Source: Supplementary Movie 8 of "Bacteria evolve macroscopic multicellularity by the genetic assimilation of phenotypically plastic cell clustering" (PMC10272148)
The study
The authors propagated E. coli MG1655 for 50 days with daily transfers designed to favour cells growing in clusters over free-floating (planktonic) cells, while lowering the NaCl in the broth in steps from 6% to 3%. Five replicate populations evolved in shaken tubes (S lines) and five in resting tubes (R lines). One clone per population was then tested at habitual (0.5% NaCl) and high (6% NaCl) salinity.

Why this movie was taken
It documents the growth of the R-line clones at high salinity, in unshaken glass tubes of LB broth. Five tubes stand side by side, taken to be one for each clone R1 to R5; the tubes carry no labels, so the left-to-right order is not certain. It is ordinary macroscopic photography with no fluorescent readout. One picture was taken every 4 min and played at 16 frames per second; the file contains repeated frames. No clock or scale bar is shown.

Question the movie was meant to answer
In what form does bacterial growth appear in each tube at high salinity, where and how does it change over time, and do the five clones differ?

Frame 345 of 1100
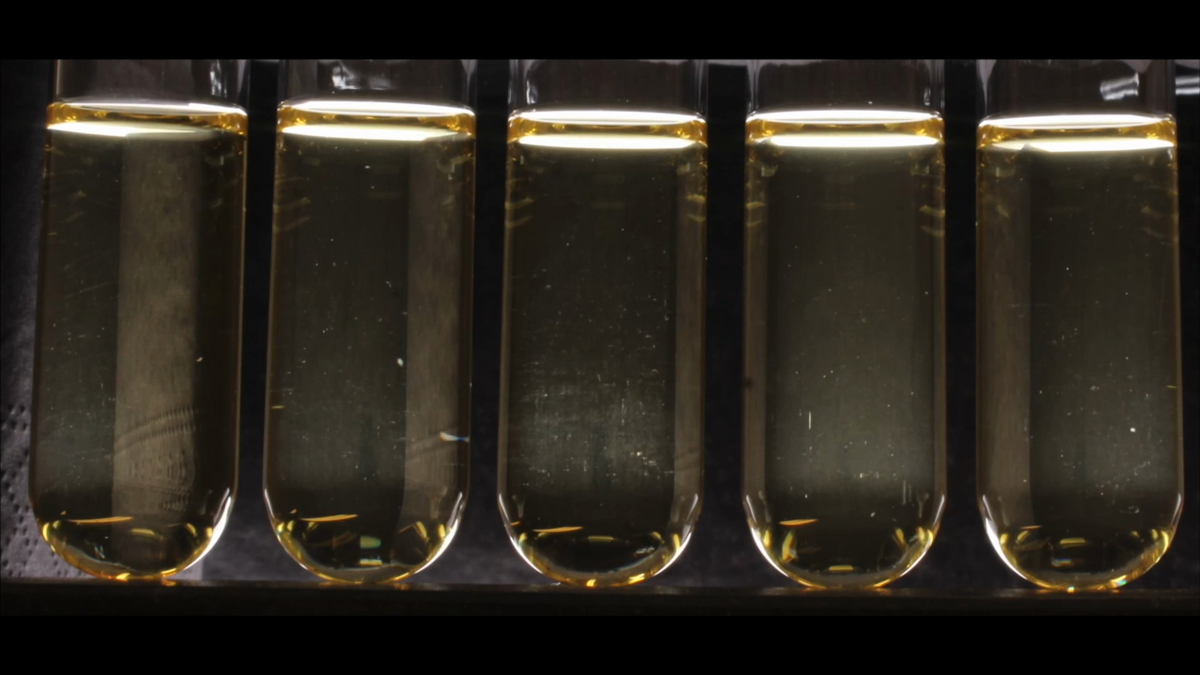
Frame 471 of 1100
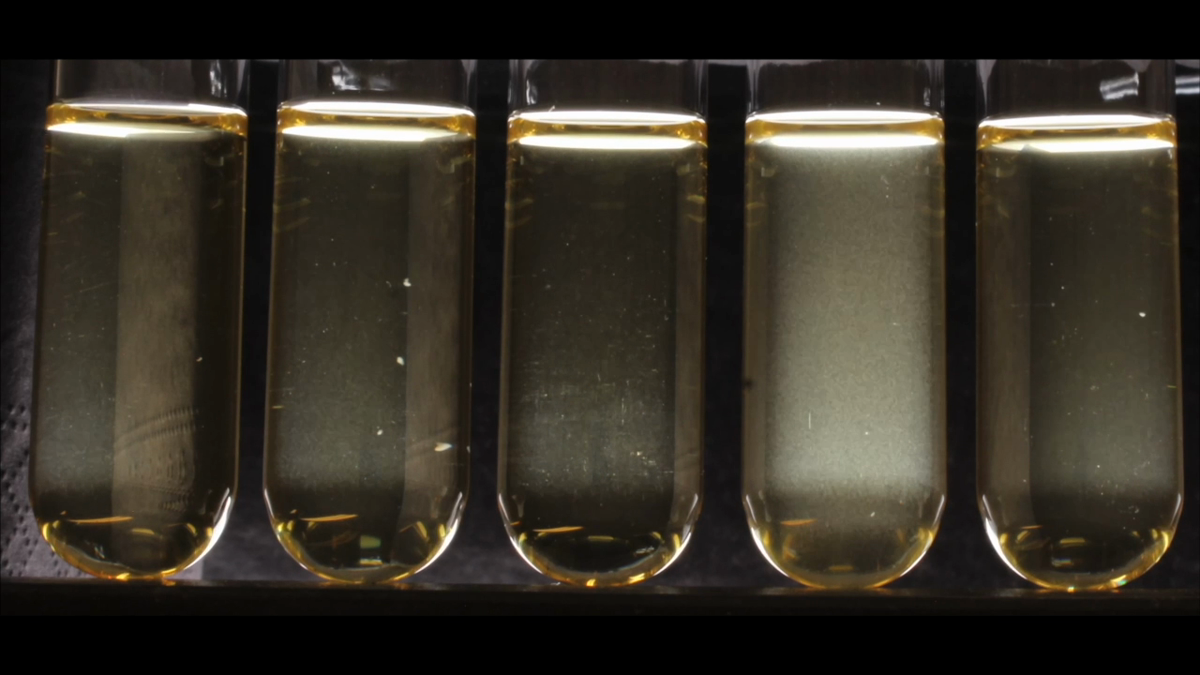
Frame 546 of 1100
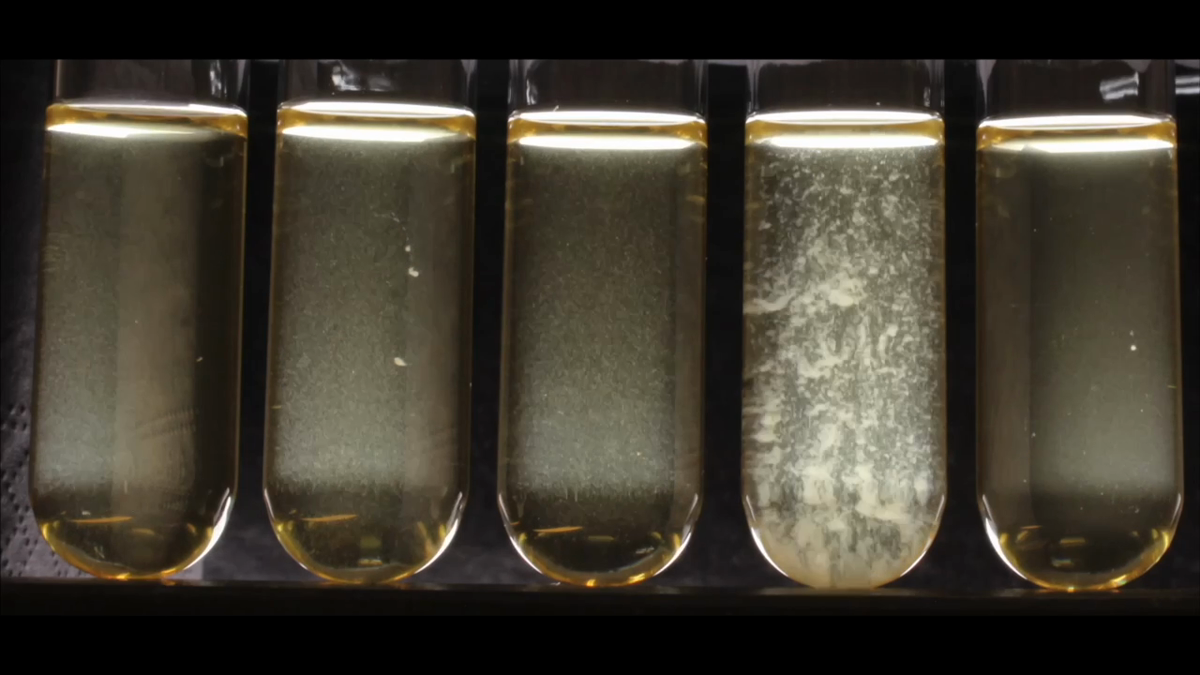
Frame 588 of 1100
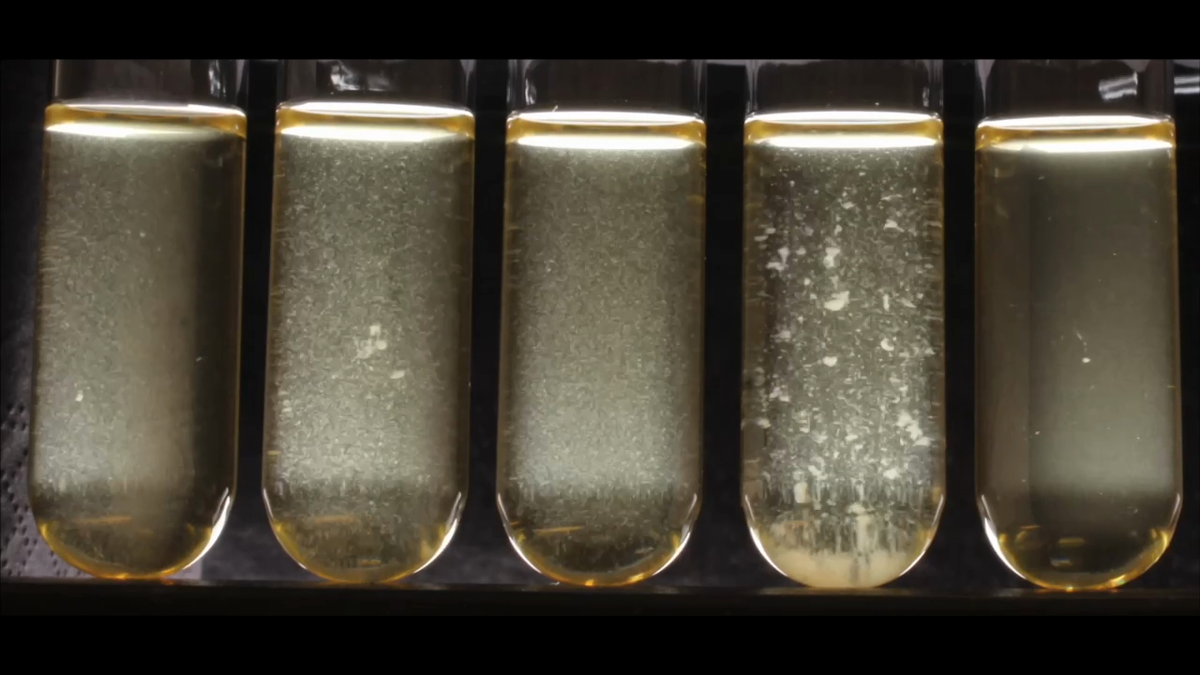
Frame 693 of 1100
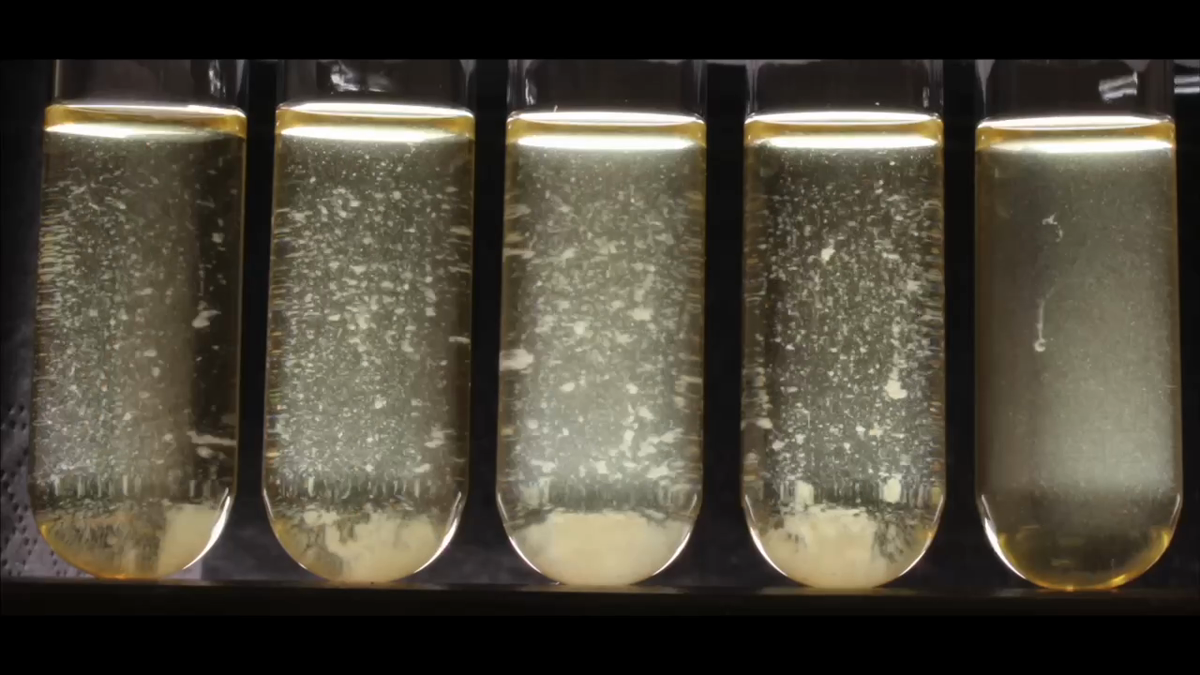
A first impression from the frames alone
One fleck that predates visible growth may seed the fifth clone's rope. Seen: a bright drifting fleck appears in the fifth tube while the broth is still clear, recurs through the long smooth phase, carries a tail by about 638, is a long thread with a dense head at 693-724, and is followed by a tall rope at 753. Inference: if it is one object, a clump carried over with the inoculum or founded by very few cells could persist for many hours and collect grains once they become sticky. The rest of the population stayed smooth around it, so two states, cohesive and dispersed, would have coexisted in one clone. That could reflect phase variation or a minority of early matrix producers.

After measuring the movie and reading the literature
An early speck collects the fifth clone's rope
In one tube of salt-stressed E. coli, a bright speck present while the broth is clear circulates for hours almost without growing, then trails smaller specks and swells into the main core of the tube's rope; tubes without such a speck also make ropes, so it is a collector and not a necessary seed.

No experiment that could show cause exists in the movies: nobody filtered the inoculum, added beads or sampled the fleck. Fleck-to-rope continuity is seen in one tube of eleven.

Within that limit the observation holds. A title card confirms that the fifth tube is R5. Several specks circulate from the first pictures. From frame 169 one dominates, in 227 of 236 kept pictures to frame 640. Movement between pictures supports identity at 330-640. Before and after, convection moves it almost anywhere in 4 min, and identity rests on its being unrivalled.

For hours the fleck hardly changes. Its brightness is flat to frame 330 and then doubles in about 420 frames, while turbidity doubles in 30-64 frames at 340-540. That argues against a colony growing at the population's rate, not against a slow clump.

At about frame 529 smaller specks begin to travel with it, mostly just above. They are present in 19/20, 18/20 and 13/19 pictures in successive windows (nulls 10.0, 9.8, 5.6), after chance level in 173 earlier pictures. The main object then grows about fivefold between 681 and 757 and lengthens into the rope. Other tailed objects coexist from 639 and grains join, so the rope has a main core but a mixed origin.

R2 repeats the switch: 9 of 177 pictures before, 30 of 30 at 499-558 (nulls 7.8 and 9.2 of 15), as a curved train. S4 gives 8/13 against 4.0, but only 2/6 in its earliest part. The other eight high-salinity tubes have no comparable fleck and cannot test this.

The fleck is not generally needed. The ancestor, S1 and R3 make ropes without one. R5, with the most conspicuous fleck, clusters last among the R tubes. In Fig. S10 another R5 tube again carries a tall rope, and cellulase abolishes it. Cellulose-like strands could thus hold the train, but no strand is seen at this stage. Phase variation is untested, and dust, precipitate and inoculum clump are indistinguishable.

The paper says that cells or clusters aggregate, without mentioning an early fleck in what we read. Seeding by pre-formed aggregates (PMC4807362) and filaments drawn from flocs (PMC4538384) are known in Pseudomonas. What remains new is modest: a timed example of early specks gaining followers before the broth clusters. Filtered broth and inoculum, or added inert beads, would decide what the fleck does.

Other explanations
1. DIFFERENT OBJECTS at different times (about 20%). For: several early specks, 4-min sampling, steps near random before 330 and after 640, other tailed objects after 639. Against: one rarely rivalled object in 227 of 236 pictures, with slowly changing brightness.

2. LIVING COHESIVE FOUNDER or phase variant dividing into the rope (about 15%). For: discrete, slow growth at 330-540, later swelling. Against: hardly enlarges while turbidity doubles several times; separate specks join it. A dense, slow-growing clump is not excluded; phase variation has no direct evidence.

3. INOCULUM CLUMP or DUST/PRECIPITATE: a sub-question of the best explanation, undecided. Presence in the first pictures argues only against formation during filming.

4. IMAGE ARTEFACT (about 5%). No identical consecutive kept pictures; object moves. Blur occurs near the floor (frame 159) but does not account for separate beads.

5. FLECK NECESSARY for a rope: rejected as a general rule. The ancestor (top blob at most about 140 until frame 560, none above 300) and S1 (about 90-250 at 100-400) made ropes without one, as did R3. In Fig. S10, untreated R5 again has a tall single rope, and tall strands appear in R1-R3 too, so ropes are a property of clone and salt. Whether those tubes had flecks is unknown.

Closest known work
Nearest opened:
PMC10272148 (source; opened): states that cells or clusters aggregate; follows no object.
PMC4807362 (opened, passages): P. aeruginosa aggregates in the inoculum seed biofilms; same carry-over idea, but on a surface and about competition for growth.
PMC4538384 (opened, passages): pre-formed P. fluorescens flocs stick to pillars and are drawn into streamers by flow; same floc-to-filament step, but wall-attached and within seconds.

Abstract or opening only: PMC8759663 (macroscopic Enterobacter aggregates move and merge), PMC4070908 (static S. epidermidis cultures, floating aggregates with strands), PMC10382557 (suspended P. aeruginosa aggregates arise de novo).

Left as new: a time-resolved case, in unshaken salt broth, of early suspended specks acquiring followers before bulk clustering, one of them becoming a rope's main core.

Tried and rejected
Linking by position before frame 330 and after 640: steps near random, not used as proof. Follower test before 529 in R5: negative, as expected (p=0.90, 0.31). R5 at 649-688: back to null, tail segmented with head. R2 wall-stuck spots: were the top blob in 21 of 192 pictures at 115-498, now excluded. R2 after 559: real equals null because grains fill the tube. S4 at 410-424: 2/6, p=0.10. R5 at habitual salinity (movie 6): turbid almost from the start, flecks could not be seen. Movie 12: viewed only. Movie 5: opened, not examined. My first draft misplaced the lead of the tail over frame 638; corrected to about 110 frames, about 4 h.

